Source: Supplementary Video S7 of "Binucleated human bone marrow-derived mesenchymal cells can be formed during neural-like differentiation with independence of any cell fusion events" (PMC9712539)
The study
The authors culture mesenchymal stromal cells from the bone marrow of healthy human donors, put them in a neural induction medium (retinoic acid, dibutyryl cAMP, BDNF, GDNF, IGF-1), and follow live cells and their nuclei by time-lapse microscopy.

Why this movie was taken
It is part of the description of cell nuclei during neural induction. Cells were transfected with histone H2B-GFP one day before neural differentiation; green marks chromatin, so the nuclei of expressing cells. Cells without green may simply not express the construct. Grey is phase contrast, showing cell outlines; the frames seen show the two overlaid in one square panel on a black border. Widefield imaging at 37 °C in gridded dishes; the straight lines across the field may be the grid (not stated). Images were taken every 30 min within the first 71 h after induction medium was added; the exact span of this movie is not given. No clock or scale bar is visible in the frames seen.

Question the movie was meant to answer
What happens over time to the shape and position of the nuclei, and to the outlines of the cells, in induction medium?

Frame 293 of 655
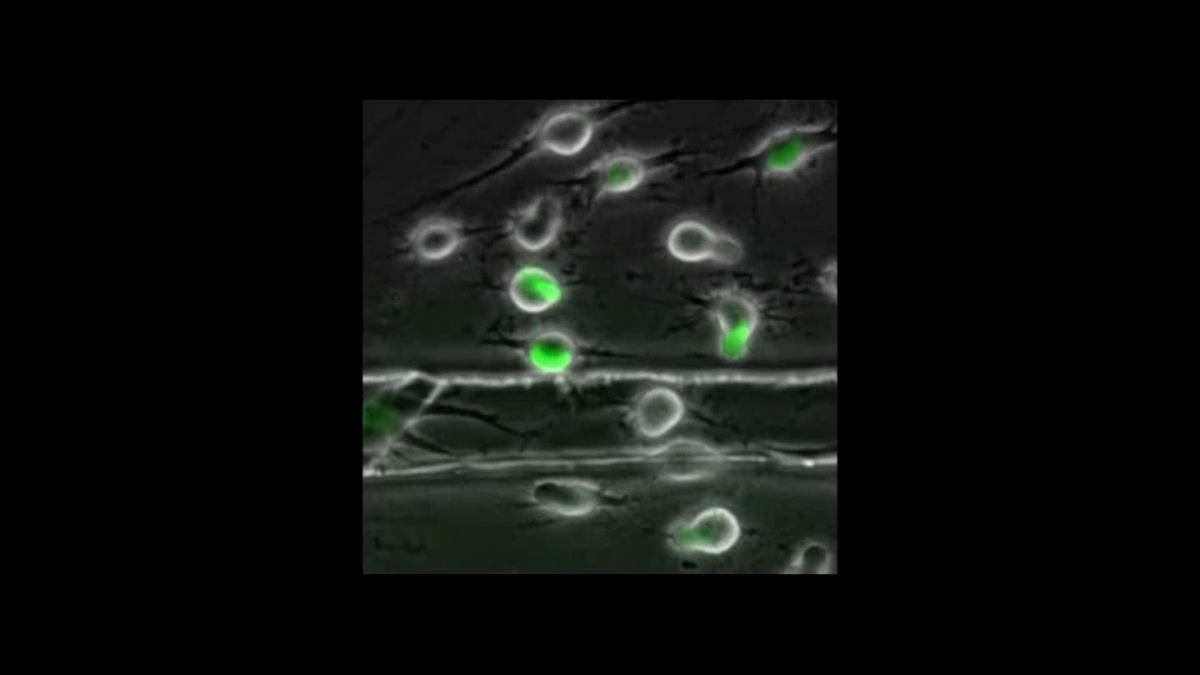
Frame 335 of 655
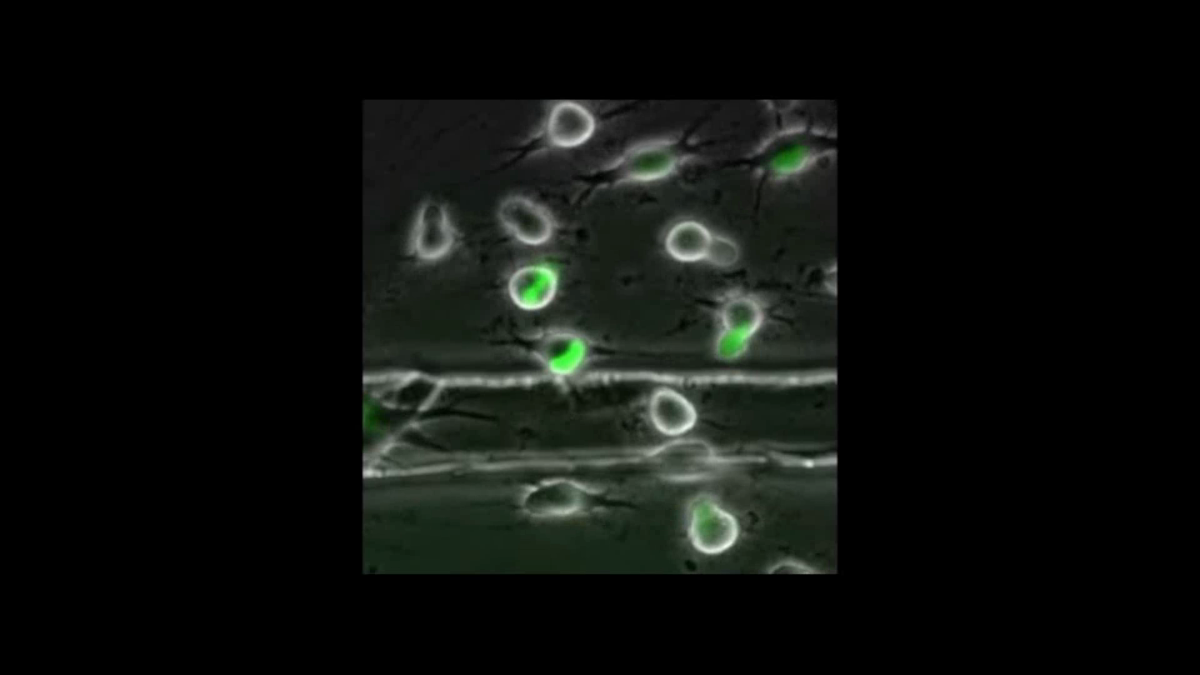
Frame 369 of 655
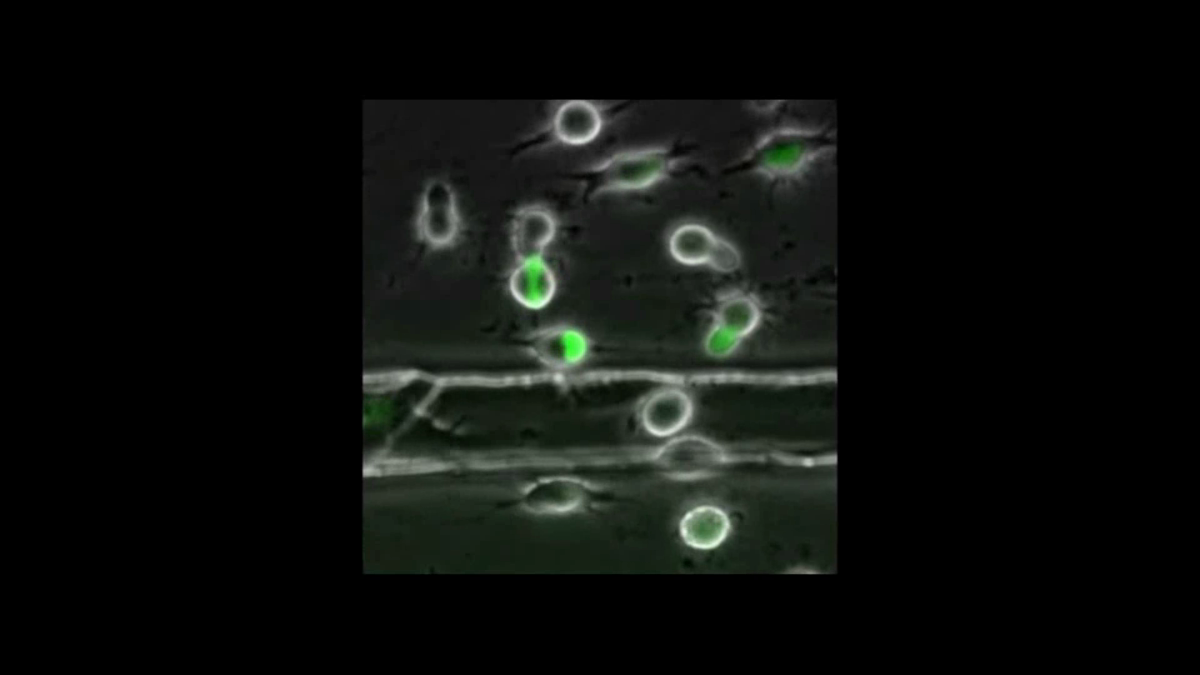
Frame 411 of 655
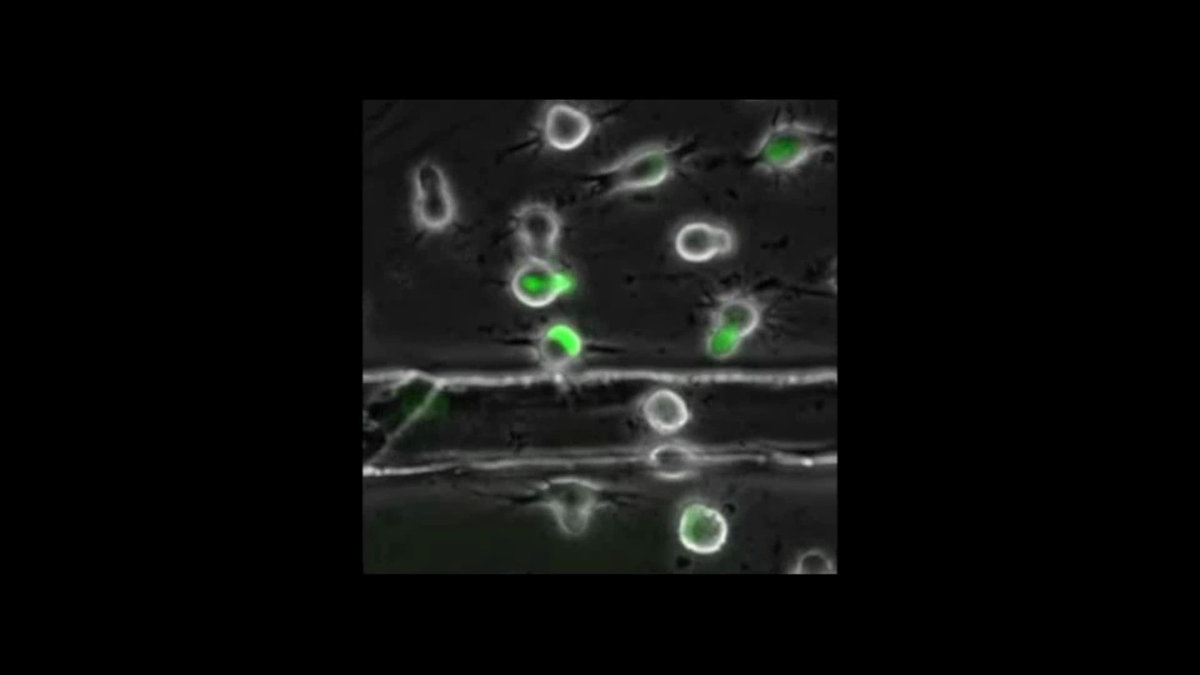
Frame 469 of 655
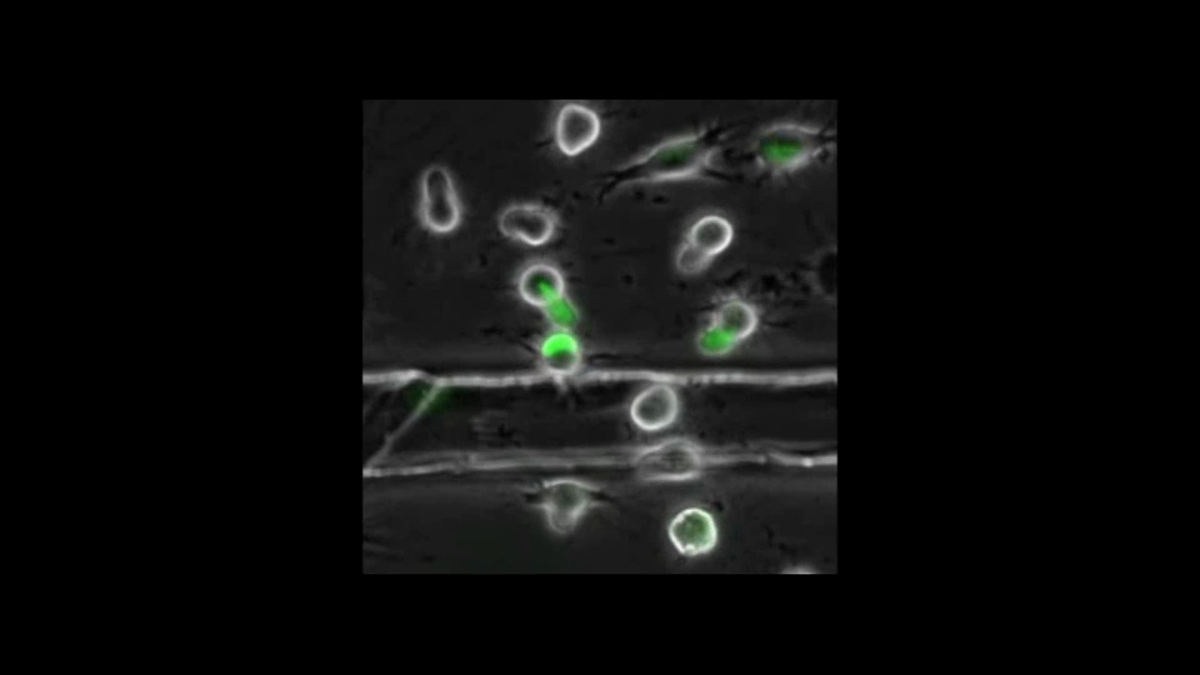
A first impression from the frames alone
Central nucleus makes about one slow full turn, then reverses several times faster. The chromatin cap faces the bottom (293), right (369), upper right (411), top (449-505), upper left (542), left (543-561) and bottom again (569-580). That is roughly one counterclockwise turn in about 17 h. It then passes back through lower left (598-617) and left (619) to the top (635), about 200 degrees the other way in about 3 h. Slow turning then quick reversal resembles winding and recoil of an elastic link, for example microtubules or intermediate filaments between nucleus and cortex. The recoil idea is inference; a motor switch or random motion late on could look the same.

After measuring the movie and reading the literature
Slow nuclear turning gives way to fast wandering
In one rounded human stromal cell the crescent-shaped nucleus circled slowly for many hours, sped up while still going the same way, and only then appeared to turn back at about the same fast speed, which gives no sign of a wound spring letting go.

First, what could not be shown. No movie labels the cytoskeleton, so the cause is untested. The reversal is one event in one cell, sampled every 30 min. One feature that argues against recoil here, a speed-up before the reversal, did not repeat in the only comparable cell.

When bone-marrow stromal cells round up in induction medium, the nucleus of the cell above the grid line flattens into a cap against one side. The first reader saw it make one slow turn and snap back, and suggested elastic recoil. The turning is seen; the recoil reading is not supported.

The movie contains 79 distinct images 30 min apart, confirmed by the stamps in Fig. 5. The cap angle (refit in 38) shows three phases. From 18 to 32 h it creeps counterclockwise from bottom to upper left, 215° at 15°/h. From 32 to 35 h it continues the same way four times faster, to the lower right, 195° at 65°/h. Then it returns 175° in 2.5 h at 70°/h, and a last step of about 100° lands at upper right. The reader placed the turning point at the bottom, missing the forward sweep at frames 583-591. Speeds on either side of the reversal agree within error.

Other cells give mixed evidence. In Video S8 a kidney-shaped nucleus goes clockwise 353° in 6 h, then at least 585° the other way. Returning further than it was wound argues against a simple spring. But that nucleus nearly stalled before a quick return, which fits recoil better than S7 does. The right-hand cell of S7 swung back and forth late without a stored full turn, and the upper cell made no full turn up to u54. So a turn followed by a direction change is seen in 2 of 4 cells. A fast, directionally unstable phase fits best, at about 65%; undersampling is the main rival.

The source paper says in words that the kidney-shaped nucleus 'began to move rapidly around the cell', and Fig. 5 shows this nucleus at successive positions without comment. The group's 2024 paper, the nearest known, reports about 30 h of remodelling before such nuclei move, 0.1-1.3 µm/min, and no cell-body rotation. At that speed an orbit could take about an hour (inference, scale judged by eye), so even the reversal may be a sampling effect. Persistent nuclear rotation at about 50°/h is known elsewhere.

What is left as new is small: turning sense and reversal, in two cells, not reported in the passages read. Angle tracking in the 10-min movies would test it.

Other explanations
1. Undersampling: more turns between images, so the direction at u70-u76 is unknown. About 20%. For: published speed; large S8 steps. Against: u70-u75 is an ordered series (696, 619, 578, 568, 520, 521), no step above about 80°.

2. Elastic winding and recoil (first reader), about 8%. For: a long turn then a turn back in 2 of 2 turning cells; in S8 a near-stall precedes the return, and the return (90-114°/h) is faster than the whole forward run (59°/h), though not clearly faster than its main part (90°/h); in S7 the 275° return stays within the stored 410-553°. Against: S7 sped up forward before reversing and returned no faster within error; the S8 return (585°, or about 827° with the unresolved jump) exceeds the 353° stored since u11 (1 of 2 cells); the S7 right cell changed direction with no full turn stored. Earlier winding cannot be excluded, so this is not a disproof.

3. Whole-cell rotation, about 7%. Against: horizontal processes stay in place during the slow turn; the 2024 paper says nuclei move while projections stay put. Not testable after u65, nor tested in S8.

4. Display or splicing artefact: rejected; images are evenly spaced and match time-stamped Fig. 5.

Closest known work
PMC10848534 (opened in passages), the nearest: same group and cells, 10 min sampling; about 30 h to form peripheral tail-less nuclei, which then begin to move; 0.1-1.3 µm/min; states that the cell body does not rotate. Left over: turning sense, persistence and reversal, not found in the passages read.

PMC9712539 (source, opened): rapid movement of a kidney-shaped nucleus around the cell; no direction, rate or reversal.

PMC12387757 (opened in passages): isolated spread Caco-2 cells show persistent clockwise nuclear rotation at about 50°/h driven by actomyosin; it cites rotation in either or a biased sense in other cells. Same: hours-long rotation at similar rates. Differs: flat cells, one direction.

Searches for rotation reversal, dynein or actomyosin rotation and vimentin links returned nothing closer.

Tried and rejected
Recoil by comparing forward and backward rates: in S7 the difference vanishes once the last 3 h of forward motion are separated; in S8 it does not cleanly vanish (stall, then fast return). Recoil by return against stored turn: S7 compatible (275° of 410-553°), S8 not (585° or more against 353°).

Tracking failures: S6 a and c (ring fits lost the cell; discarded). First S8 track wrong at u18-u28, replaced by a check with u20 removed. S7 upper cell: the track jumped to the central cell from u55, and its long-axis angle is unreliable when the nucleus is near round. S7 right cell: the ring fit landed on the nucleus instead of the body in many images, so only the montage was used.

No statistics on turn size against reversal speed: two cells.

